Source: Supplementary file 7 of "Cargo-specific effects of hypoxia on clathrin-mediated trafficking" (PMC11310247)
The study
The authors use live-cell widefield epifluorescence microscopy and vesicle tracking in a human breast cancer cell line, MDA-MB-231, to ask whether low oxygen changes the behaviour of clathrin-coated vesicles, without stimulation or after adding a fluorescent cargo (EGF or transferrin).

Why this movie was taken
It is the normal-oxygen (21% O2) example for transferrin; a matching movie was taken at 1% O2. The cell stably expresses GFP-tagged clathrin heavy chain (green). Alexa Fluor 546-conjugated transferrin (red) was applied for 5 min on ice to hold trafficking, then replaced with imaging medium; cells were returned to 37 °C at the start of imaging. Three panels show the same cell: green channel left, red channel middle, merge right, where overlap appears yellow. One frame per second, 120 frames, clock printed from 0 to 119 s; where this stretch falls in the 80 min recording is not stated. Scale bar 10 µm.

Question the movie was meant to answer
How are clathrin and transferrin signals distributed in the cell at normal oxygen, and how do they move over time?

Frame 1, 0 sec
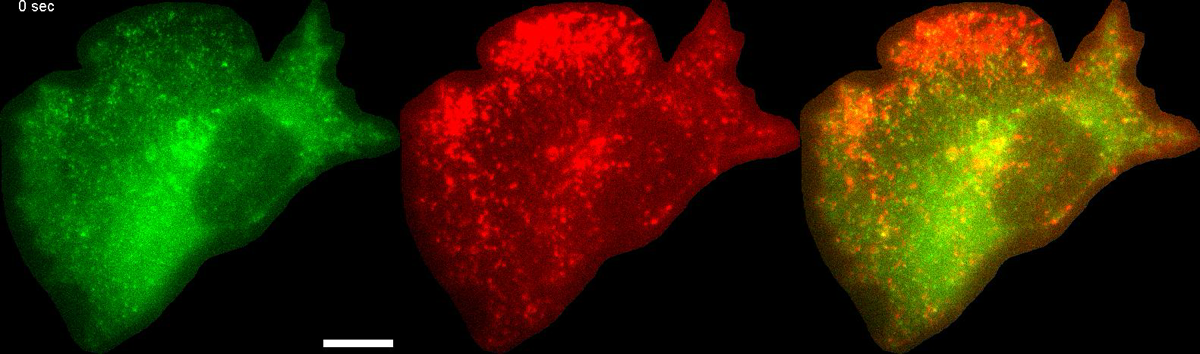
This breast cancer cell takes up iron by clathrin-mediated endocytosis. From other work, transferrin binds its receptor, AP-2 gathers the receptors into clathrin-coated pits, and the vesicles pinch off and shed their coats within seconds. Acidic early endosomes then release the iron, and the receptor carries apo-transferrin back to the surface, directly or through juxtanuclear recycling endosomes. Clathrin also coats trans-Golgi and endosomal membranes, so a GFP-clathrin spot is not necessarily an endocytic pit. The experiment follows both markers at normal oxygen, as the reference for 1% O2.

Clathrin is spread over the cell as small puncta, probably pits and coated vesicles, above a haze of soluble triskelia and out-of-focus coats. It is most concentrated beside the nucleus, which largely excludes it. There, a few rings 1–2 µm across suggest clathrin on the rims of enlarged endosomes.

Transferrin is packed into clusters in the rounded peripheral lobe and at a neighbouring edge, with more beside the nucleus, from where a row of spots reaches out over the nucleus. That juxtanuclear pool suggests some cargo is already internalised, although widefield cannot separate surface from interior. Clathrin puncta are present in the lobe too, but transferrin far outweighs them, so much of it probably sits in uncoated early endosomes. The merged signals look most mixed beside the nucleus because both are bright there; thick cytoplasm superimposes compartments, so this is not proof of shared membranes.

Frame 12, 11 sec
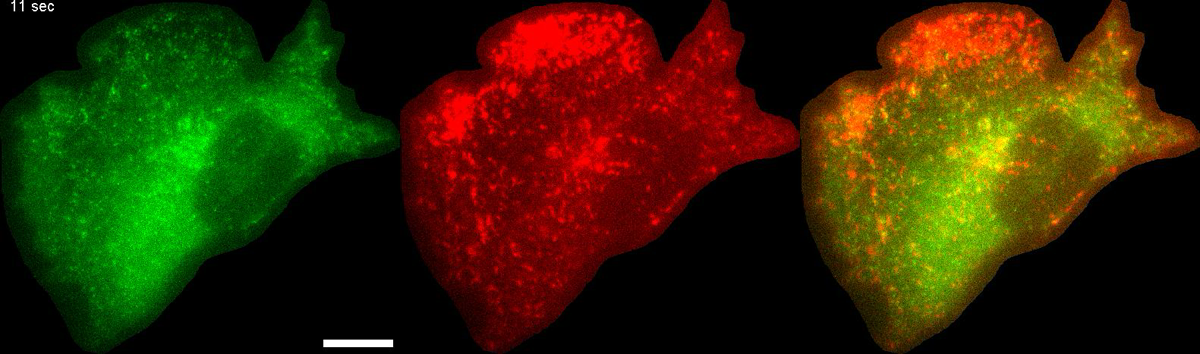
The cell is handling transferrin in two modes: most cargo stays within large, nearly stationary clusters while smaller compartments keep rearranging in the cytoplasm between them. Over these 11 s the clusters in the peripheral lobe and at the neighbouring edge keep their place and extent, so there is no bulk shift toward the nucleus. In the cytoplasm between edge and nucleus, small transferrin spots rearrange from second to second, and short streaks around 4 s soon change or disappear. Such streaks are probably tubular endosomes or carriers moving along microtubules during the exposure. A curved string of transferrin leading from the edge cluster toward the lobe becomes more continuous by about 7 s and persists, perhaps a tubule or a file of carriers.

Beside the nucleus, the clathrin ring and the nearby rounded body carrying both markers persist, unlike a single coated vesicle that uncoats within seconds. This favours longer-lived endosomes, though overlap alone does not prove a shared membrane. Transferrin fills the clathrin ring as well, and a row of spots still extends from the juxtanuclear pool over the nucleus.

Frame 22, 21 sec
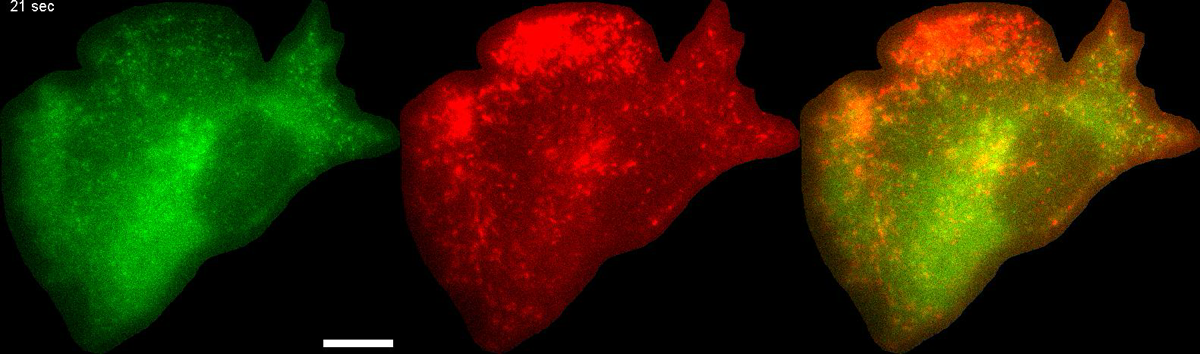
The cell keeps its transferrin stores in place while the cargo between them goes on being rearranged. Over these 10 s the lobe and edge clusters hold their position, and the hollow, rounded transferrin body beside the nucleus, nearly 2 µm across, remains recognisable, supporting a long-lived endosome. A smaller endosome inward of the edge is compact at 11 s, stretched at 14–16 s and compact again by 18 s, perhaps extending a tubule or having a carrier pass alongside. Around 16 s a thin transferrin streak a few µm long crosses the mid-cytoplasm and is gone by 18 s, again suggesting a tubule or moving carrier. The curved string toward the lobe persists, with spots below it merging into a short arm by 16–19 s.

At 21 s, clathrin puncta and small transferrin spots blur abruptly, from one second to the next, over much of the cell and less in the opposite protrusions. Both markers losing contrast together within a second is what a focus shift does; neither mass uncoating nor cargo loss would be expected to be so sudden in both.

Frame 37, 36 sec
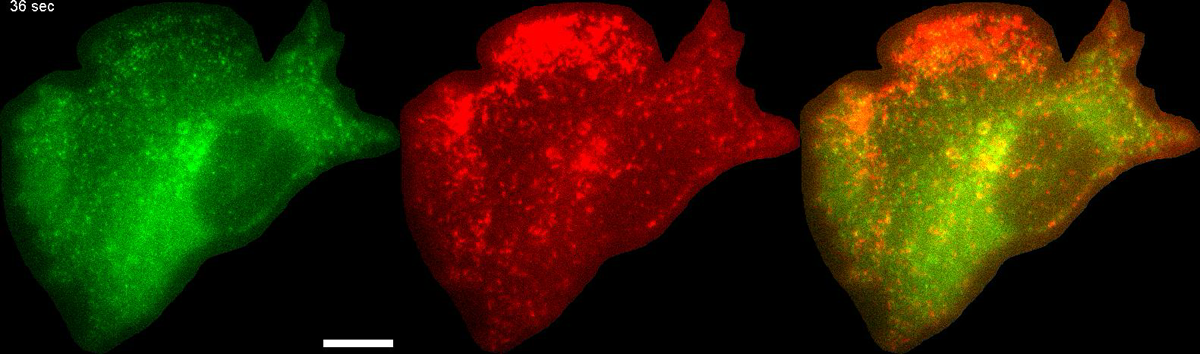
The cell's puncta sharpen again at 23 s, two seconds after they blurred, clathrin and transferrin together and at much the same density as before. Mass uncoating would not be expected to reverse so quickly in both markers, so this supports a focus shift as the cause.

Transferrin remains in the lobe, edge and juxtanuclear pools, with no visible transfer between them, while small carriers keep rearranging around them. The outer part of the lobe, however, has begun to creep inward: by about 32 s its clathrin puncta and its transferrin have together moved some 0.3–0.4 µm, while the opposite protrusions have barely moved. Two different markers moving alike suggests that the lobe itself is contracting or flowing inward, rather than cargo being transported.

Beside the string linking edge and lobe, a thin wavy extension at 26 s becomes a short arm by 28 s and is no longer distinct by 31 s, as expected if endosomal tubules form and retract or break, although aligned carriers could look alike. At 36 s, fine strands fan from the edge cluster toward the cell margin, possibly recycling tubules, but one frame cannot give their direction.

The hollow transferrin body and the nearby clathrin ring are still recognisable, and by now transferrin outlines that ring too, as expected of receptor-bound cargo on an endosome's limiting membrane.

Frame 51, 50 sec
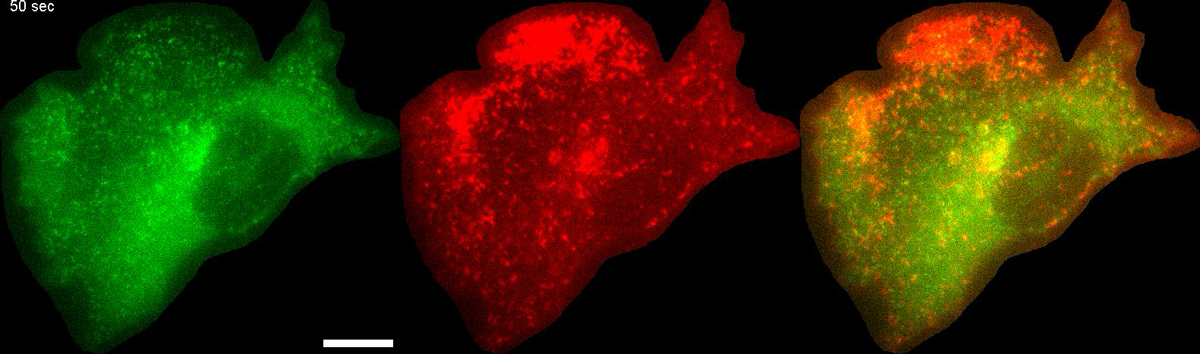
The edge cluster keeps its transferrin while its fine extensions turn over. The strands fanning toward the margin are still visible at 38 s and mostly lost by 43 s; one shows again at 45 s and is gone by about 47 s. Short-lived endosomal tubules that extend, retract or break would behave this way, though cargo release at the surface cannot be shown here.

The curved string toward the lobe looks beaded at 41–43 s, then more continuous again by 50 s, when it joins the edge cluster broadly and the cluster's bright area extends about half a micrometre toward it. That favours a file of closely spaced endosomes or carriers over one stable tubule, refining the earlier alternatives.

Beside the nucleus, transferrin spots again line up from the juxtanuclear pool across the nuclear area, as a short streak around 45 s and a longer row by 50 s. Spots have occupied much the same path since the start, so it is probably a lasting microtubule route, or a beaded tubule, in the thin cytoplasm above or below the nucleus. The hollow transferrin body persists, the clathrin ring is still outlined by transferrin as well, and clathrin remains concentrated beside the nucleus, with no net redistribution of either marker apart from the slow inward creep of the outer lobe.

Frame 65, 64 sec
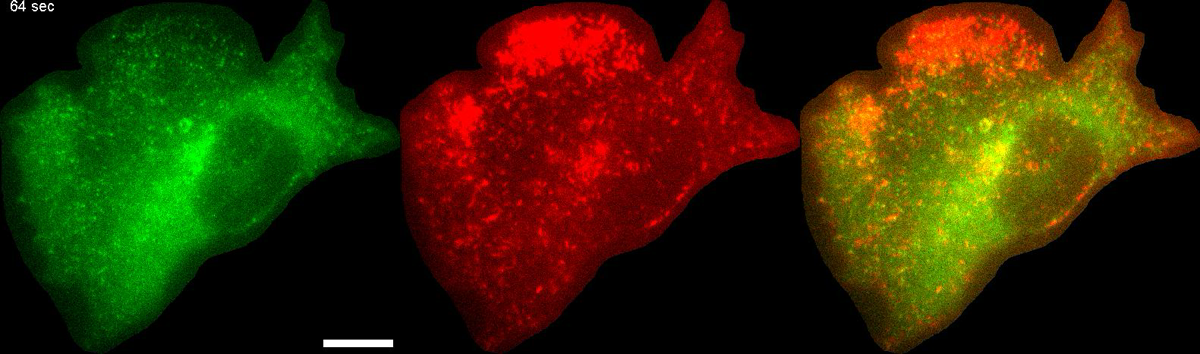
The cell breaks the transferrin bridge between its edge cluster and the lobe, while both stores persist. The broad join seen at 50 s thins, and by about 55–57 s a gap separates the string from the edge cluster. The remainder shortens into an irregular patch near the lobe by 62–64 s, and the edge cluster looks more compact. This supports a file of separate endosomes or carriers that dispersed, although a severed tubule network could look similar; the fate of the cargo cannot be followed. The lobe's outer part goes on creeping inward, in both markers, by now 0.4–0.9 µm from its starting position.

Deeper in the cytoplasm, a thin curved strand about 4 µm long appears by 62–64 s, probably a tubule or aligned carriers. Beside the nucleus, the clathrin ring is at its clearest, nearly 2 µm across. Transferrin traces the same ring until about 60 s and fills its centre by 64 s, strengthening the case for clathrin on a cargo-containing endosome. The separate hollow transferrin body, distinct at 57–59 s, is fainter and drawn out by 64 s, and as the rest of the cell stays sharp, reshaping is the likelier reason.

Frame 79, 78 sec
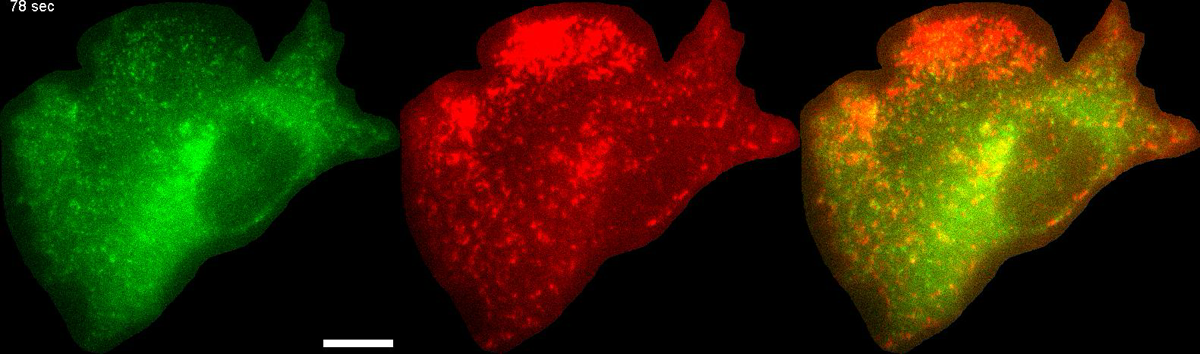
The edge cluster stays anchored while the transferrin endosomes around it keep regrouping. A small satellite patch gathers just inward of the cluster by about 71–73 s and is still there at 78 s, probably neighbouring endosomes coming together, although fusion cannot be distinguished from crowding. The remnant of the former bridge alternates between beaded and continuous and stretches into a thin arm around 76 s without clearly rejoining the edge cluster, which again suits a changing file of endosomes or carriers.

Deeper in the cytoplasm, the 4 µm strand is already broken at 66 s and lost by 69 s, so it was a short-lived tubule or chance alignment.

Beside the nucleus, the hollow transferrin body is recognisable again around 69–73 s, so its fading at 64 s did not mean it was lost. The clathrin ring, clear at 66 s, closes into a solid patch by 76–78 s that still stands well above its surroundings and still holds bright transferrin. Puncta elsewhere stay as sharp as before, so the endosome probably changed shape or turned, rather than losing its coat or leaving focus. The main transferrin pools show no net exchange.

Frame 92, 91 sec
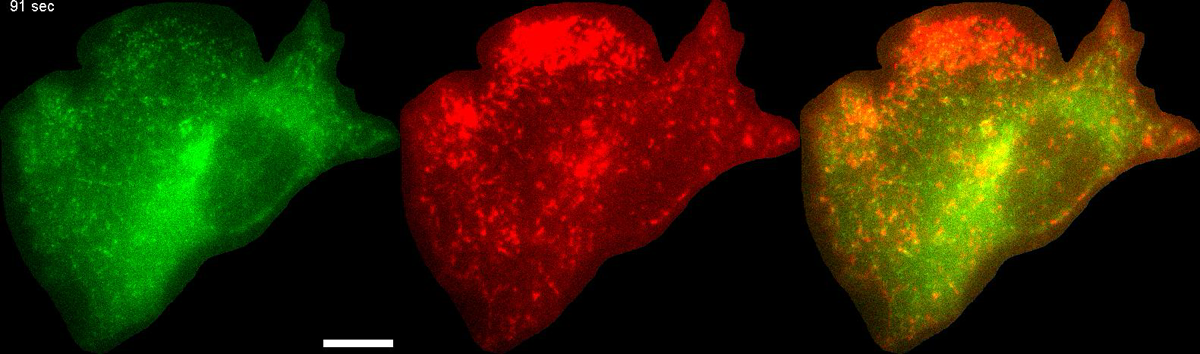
The cell keeps its large clathrin-bearing endosome while smaller transferrin compartments change shape. Beside the nucleus, the clathrin body opens into a ring again by about 84–91 s, with a bright rounded transferrin body at the same place. The coat therefore persisted through the time when the ring looked solid, and its recurrence supports clathrin on a long-lived, cargo-containing endosome that changes shape or orientation.

The neighbouring transferrin pool looks brighter and more compact from about 82–84 s, but no stream of carriers can be followed into it, so local crowding could explain this as well as cargo arrival.

Between the edge cluster and the nucleus, many spots look elongated by 87–91 s, some as short, roughly parallel streaks. They are probably tubular endosomes or carriers aligned on microtubules; puncta across the cell keep their sharpness, so a focus change does not explain them. The satellite patch inward of the edge cluster now resolves into several closely packed spots, favouring clustering over complete fusion. The edge store stays in place, and the outer lobe continues its slow inward creep.

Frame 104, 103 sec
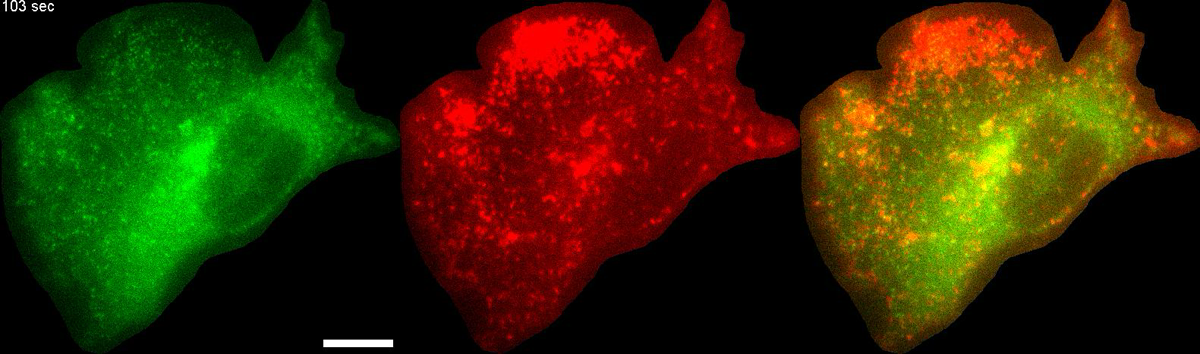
The cell disperses its satellite group of transferrin endosomes while keeping the main stores. The patch just inward of the edge cluster is still recognisable at 95 s, loosens by about 97–99 s and is mostly scattered spots by 103 s. Its members were therefore probably crowded neighbours rather than one fused endosome, though some may have left focus.

Along the inner margin of the lobe, transferrin forms short strands pointing into the cell at about 97–99 s. One separate arm, clear at 99 s, is lost by 101 s, and the others look beaded by 103 s, consistent with brief tubules or aligned carriers. The mid-cytoplasmic streaks seen at 91 s also give way to rounder spots without any change in overall sharpness, as expected if tubules retract or carriers pause.

Beside the nucleus, the transferrin pool keeps a compact core without a traceable inflow of carriers. The clathrin ring and its transferrin body persist; the transferrin body is now larger and brighter at its rim than at 80 s, although the ring's centre is less clear by 103 s.

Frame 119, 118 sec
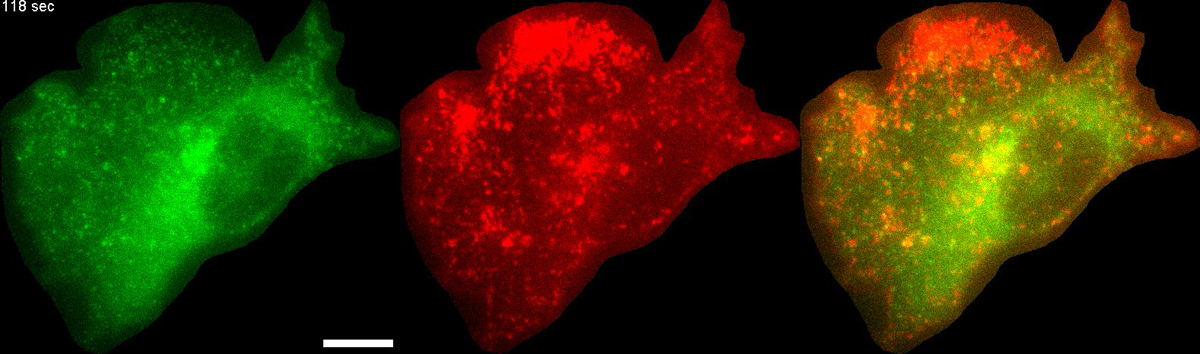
The cell ends this stretch with its transferrin stores intact and the small compartments around them still changing. A short kinked strand between the edge cluster and the juxtanuclear pool lasts from 103 to about 110 s, bending into a curve before it is lost by 113 s. Keeping its identity while changing shape suits a single flexible tubular endosome better than chance alignment. Farther inward, spots form an elongated file around 113 s and a compact tuft by 118 s beside a bright body that stays put, so transferrin there becomes visibly coarser, probably by endosomes clustering or fusing.

Beside the nucleus, the compact transferrin core looks more diffuse by 116–118 s. The clathrin ring, clear through about 105 s, loses its outline and roughly a third of its contrast, while the transferrin body at the same place stays as bright. Defocus should blur both, and puncta elsewhere stay sharp, so partial loss or rearrangement of the clathrin is possible.

Across nearly two minutes, the outer lobe has moved about 0.7–1.4 µm inward in both markers, and the nuclear margin with its neighbouring pool about 0.8 µm away from the lobe, while the opposite protrusions moved 0.3 µm or less. Contraction or inward flow of the lobe, carrying pits and endosomes together, is the likely cause. No net transfer between pools is visible, although balanced exchange would be invisible here.

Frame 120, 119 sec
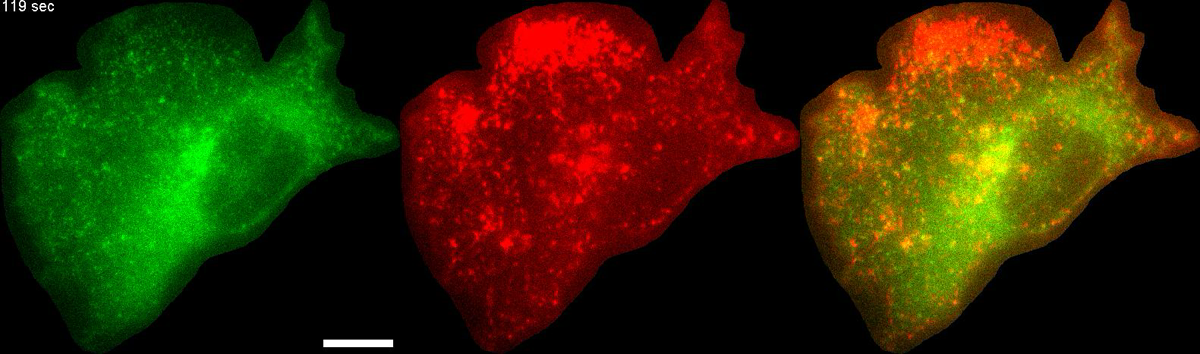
The cell shows no distinct trafficking event in this last second. The lobe, edge and juxtanuclear transferrin stores keep their place, and clathrin remains concentrated beside the nucleus over a field of fine puncta. In the cytoplasm between them, about three quarters of transferrin spots can be matched to a spot within 0.5 µm one second later, and the inward endosome group changes outline only slightly. Most compartments are therefore confined or nearly stationary at any one moment, and the regrouping in earlier notes builds up over several seconds, probably through brief runs by a minority of carriers.

At normal oxygen, then, this cell holds most transferrin in persistent pools that shift only slowly as the lobe draws inward. In the periphery transferrin far outweighs clathrin, and beside the nucleus both are bright and superimposed. Clathrin puncta coincide with transferrin spots more often than chance in every region, as expected if some are pits, vesicles or coated endosomes carrying it. Whether 1% O2 changes that pattern needs the matching movie and vesicle tracking across many cells.

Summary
Transferrin enters cells on its receptor through clathrin-coated pits, releases iron in early endosomes and recycles to the surface; that cycle is known from other work. In this cell, transferrin stays concentrated in a peripheral lobe, a neighbouring edge cluster and a juxtanuclear pool, while smaller compartments rearrange between them. Clathrin forms scattered puncta and is densest beside the nucleus. A transferrin string joins edge and lobe, broadens by 50 s, breaks by 55–57 s and shortens by 64 s. Strands fan from the edge cluster at 36–38 s and are mostly gone by 43 s. A satellite group gathers by 71–73 s and scatters by 103 s. A clathrin ring beside the nucleus, carrying transferrin throughout, lasts more than 100 s and probably marks a long-lived endosome. Meanwhile the outer lobe creeps inward by about 0.7–1.4 µm in nearly two minutes, clathrin and transferrin together, and the nuclear margin shifts about 0.8 µm away from the lobe, while the opposite protrusions hardly move. This is probably contraction or inward flow of the lobe rather than cargo transport. Focus slips clearly only at 21–22 s.

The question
The movie answers partly. The distribution is clear at 0, 64 and 119 s: clathrin is punctate throughout and concentrated beside the nucleus, whereas transferrin is strongest in the lobe and edge, where it far outweighs clathrin. The merged signals look most mixed beside the nucleus, where thick cytoplasm could superimpose compartments; spot by spot, clathrin coincides with transferrin more often than chance in every region. Motion is mostly confined, with about three quarters of transferrin spots matched within 0.5 µm a second later, brief carrier-like streaks, and regrouping over seconds. The clathrin pattern appears to change more slowly than the transferrin pattern, though fixed background may add to that. No clear stream links the pools. Crowding, display saturation in the lobe and widefield blur prevent individual clathrin lifetimes, uptake events or track directions from being read by eye. One cell cannot establish the normal-oxygen pattern or any effect of hypoxia; the 1% O2 example shows more dispersed transferrin spots, but it too is a single cell.

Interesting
First, transferrin occupies the clathrin ring throughout, itself outlining it at about 28–60 s; the ring closes into a patch at 76–78 s, reopens by 84–91 s, and loses clathrin contrast but not transferrin by 112–118 s. Clathrin may coat an enlarged sorting endosome, perhaps with Hrs, rather than form an endocytic vesicle. Confidence is moderate; confocal imaging with EEA1 and Hrs, or correlative electron microscopy, would test it.

Second, the edge–lobe string breaks and shortens within seconds, and a kinked strand bends at 103–110 s. Spots also line up repeatedly over the nucleus. Files of carriers on lasting tracks and flexible recycling tubules may coexist. Confidence in rapid remodelling is high, but low in its mechanism. Faster super-resolution imaging with Rab4, Rab11 and microtubule markers, plus nocodazole, could separate them.

Third, transferrin is strongly polarised to one lobe and edge, without matching clathrin enrichment, and that lobe draws inward. Peripheral early endosomes may be held in a contracting region, or receptors may remain on folded membrane. Confidence in the asymmetry and the inward movement is high, but low in their cause. Acid stripping or surface quenching, with membrane, actin and EEA1 labels and a myosin inhibitor, would distinguish these.

